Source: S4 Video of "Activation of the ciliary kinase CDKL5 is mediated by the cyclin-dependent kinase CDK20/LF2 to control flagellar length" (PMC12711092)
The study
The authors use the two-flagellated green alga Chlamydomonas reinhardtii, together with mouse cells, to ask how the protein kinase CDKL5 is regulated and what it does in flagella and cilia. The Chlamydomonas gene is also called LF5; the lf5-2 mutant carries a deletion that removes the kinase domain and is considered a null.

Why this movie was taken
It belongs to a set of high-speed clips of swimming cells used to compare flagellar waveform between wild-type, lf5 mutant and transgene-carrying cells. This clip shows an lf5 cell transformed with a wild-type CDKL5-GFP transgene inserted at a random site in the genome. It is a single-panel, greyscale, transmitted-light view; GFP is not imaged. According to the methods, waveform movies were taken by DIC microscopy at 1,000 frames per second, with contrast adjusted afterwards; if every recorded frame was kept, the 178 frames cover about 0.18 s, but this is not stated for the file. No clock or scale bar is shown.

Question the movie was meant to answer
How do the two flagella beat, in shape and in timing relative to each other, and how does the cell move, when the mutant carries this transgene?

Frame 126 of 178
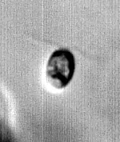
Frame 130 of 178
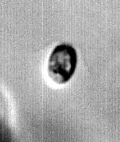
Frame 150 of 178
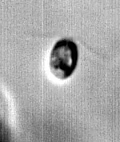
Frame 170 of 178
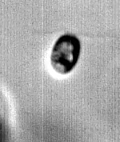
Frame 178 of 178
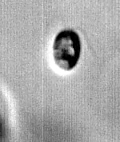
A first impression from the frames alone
The flagella exchange their lead within one beat because one flagellum takes a short cycle, without visible loss of the breaststroke. Seen: for seven power strokes the partner flagellum leads by about two to four frames. At frame 157 it is already curled beside the anterior end, but at 167 the clearer flagellum is a nearly straight lever while the partner still has a distal bend. At 172-178 the partner finishes its sweep last. The notes time the clearer flagellum's cycle at 19-20 frames instead of about 23, while the partner stays near 24, so relative phase jumps about five frames (roughly a fifth of a cycle). The swing starts during recovery and is abrupt, not a slow drift. The body turns in the opposite sense at the same time (161-169), which supports a real timing change. Known: wild-type cis and trans flagella differ in intrinsic frequency, are coupled, and can slip, with slips usually showing a reduced beat envelope (PMC3973360); no reduced envelope is obvious here. Inference: phase noise within basal coupling, a switch between two allowed offsets, or the opening of a slip cut off by the end of the clip. One event in one cell cannot be tied to CDKL5.

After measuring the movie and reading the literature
One flagellum shortens a beat, swapping the lead
In one swimming alga carrying the replacement gene, one of its two flagella cut short the turn between two strokes, so the flagellum that had been slightly behind moved ahead for the last recorded beat, a timing wobble of a kind already described in normal cells.

What cannot be settled comes first: this is 1 event in 1 cell, at the last of 6 measurable stroke starts. Whether it was noise or the first part of a slip needs frames that the file does not have. Cause and any link to CDKL5 are untested.

Chlamydomonas swims by beating two flagella together, usually with a small lag. The first reader saw the lag change sign within one beat and asked whether body rotation could explain it. I registered the body on its internal texture and re-tracked both base angles in the body frame. The event survived. The left flagellum's cycle fell to 19.2 frames after 22.3, while the right took 23.8 after 22.4. The right had led at all five earlier measured starts, by 1.4-3.3 frames; then the left led by 1.4. The swing is 4.5 frames, about a fifth of a cycle. Twelve pairs of inward crossings give 3.2-4.0, and matching whole flagellar shapes gives the same pattern. Body rocking reversed at 161-169. Uncorrected tracking is weaker, from about 1.3 to 3.9 at outward crossings, with no sign change in some pairs.

The time was lost mainly at the turn from power to recovery stroke: the left base stayed at its outer limit for 5 frames instead of 9-11. Its peak base angle was unchanged. The tip lies in the halo, so whether the whole sweep shrank is unknown. The reader's 'starts during recovery' is therefore slightly late.

The best explanation is phase noise within a locked breaststroke (about 70%, inferred). An earlier long left cycle of 25.0 frames shifted the offset the other way. The wild-type clip shows no exchange of lead in 5 beats, but its offset also moved 2.6-3.1 frames over its first beat (uncorrected, near the file edge). Published wild-type data place the most waveform noise at stroke transitions (PMC7616081) and the weakest synchrony at the power-to-recovery turn (PMC3973360). A slip opening (about 22%) would fit the one-sided speed-up, but published slips run about 30% faster with a smaller envelope; here it was about 16%, with unchanged base amplitude.

The paper plots the percentage of synchronized beats in Fig 2E and says synchrony was almost completely rescued. It traces one flagellum only in Fig 2F; S3 Fig has no phase data. I found no report of this event. What remains new is a single example, in a rescued lf5 cell, of a kind of fluctuation already known in wild type.

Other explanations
1. Opening of a phase slip cut off by the end of the file, about 22%. For: one flagellum speeds up, the other does not, the cell rocks. Against: about 16% faster rather than ~30%, and no attenuated base amplitude. Untestable without more frames.
2. Switch between two preferred offsets, about 3%. Five starts lie at +1.4 to +3.3 and one at -1.4; six values cannot show two peaks.
3. Steering response (light or calcium), about 3%. Eyespot and light direction unknown; the rocking follows from stroke order.
4. Projection, roll or body-rotation artefact, about 2%. Tested: body-frame tracking strengthened the effect. Out-of-plane roll was not measured.
5. CDKL5 or incomplete-rescue effect: not tested. This could underlie any of the above; the paper's Fig 2E has two low-synchrony rescued cells, but 1 cell here cannot link them.

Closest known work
NEAREST: PMC3973360 (opened), wild type on pipettes: constant lag, local fluctuation of phase difference within the locked state, weakest synchrony at the power-to-recovery transition, and slips with the trans flagellum ~30% faster and attenuated for whole beats. Same: one flagellum shortens while its partner does not, near that transition. Differs: a free-swimming rescued lf5 cell, about 16% faster for one cycle, 0.2 cycle, sign of lag reversed, eyespot unknown.
PMC7616081 (opened): fluctuating beat intervals, noise peaking at transitions, period correlated with swept area.
PMC11098555 (opened): trans flagellum faster and noisier; phase difference fluctuates around 0.
PMC7616080 (abstract only): ptx1 switches between in-phase and antiphase, far larger.
LEFT AS NEW: only a single documented example in a rescued lf5 cell.

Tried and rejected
My first draft said the swing was 3.2-4.5 frames 'over all measures'; uncorrected outward crossings go as low as about 1.3, so that was wrong. It also rejected the reader's steady lead of two to four frames; with body correction the right led at all five measured starts by 1.4-3.3, close to the reader's statement, though not constant. It also called the wild-type lead stable; tracking shows it drifts. Still rejected: that the change begins in recovery (mostly at the outer turn). Failed tests: gain 1.5 views, left texture energy, first S3/S5 kymograph, a few S3 crossings at the clip edges (left -50 first, right 50 last). The dark-pixel body angle is biased by shading in absolute terms; it was replaced by texture registration.

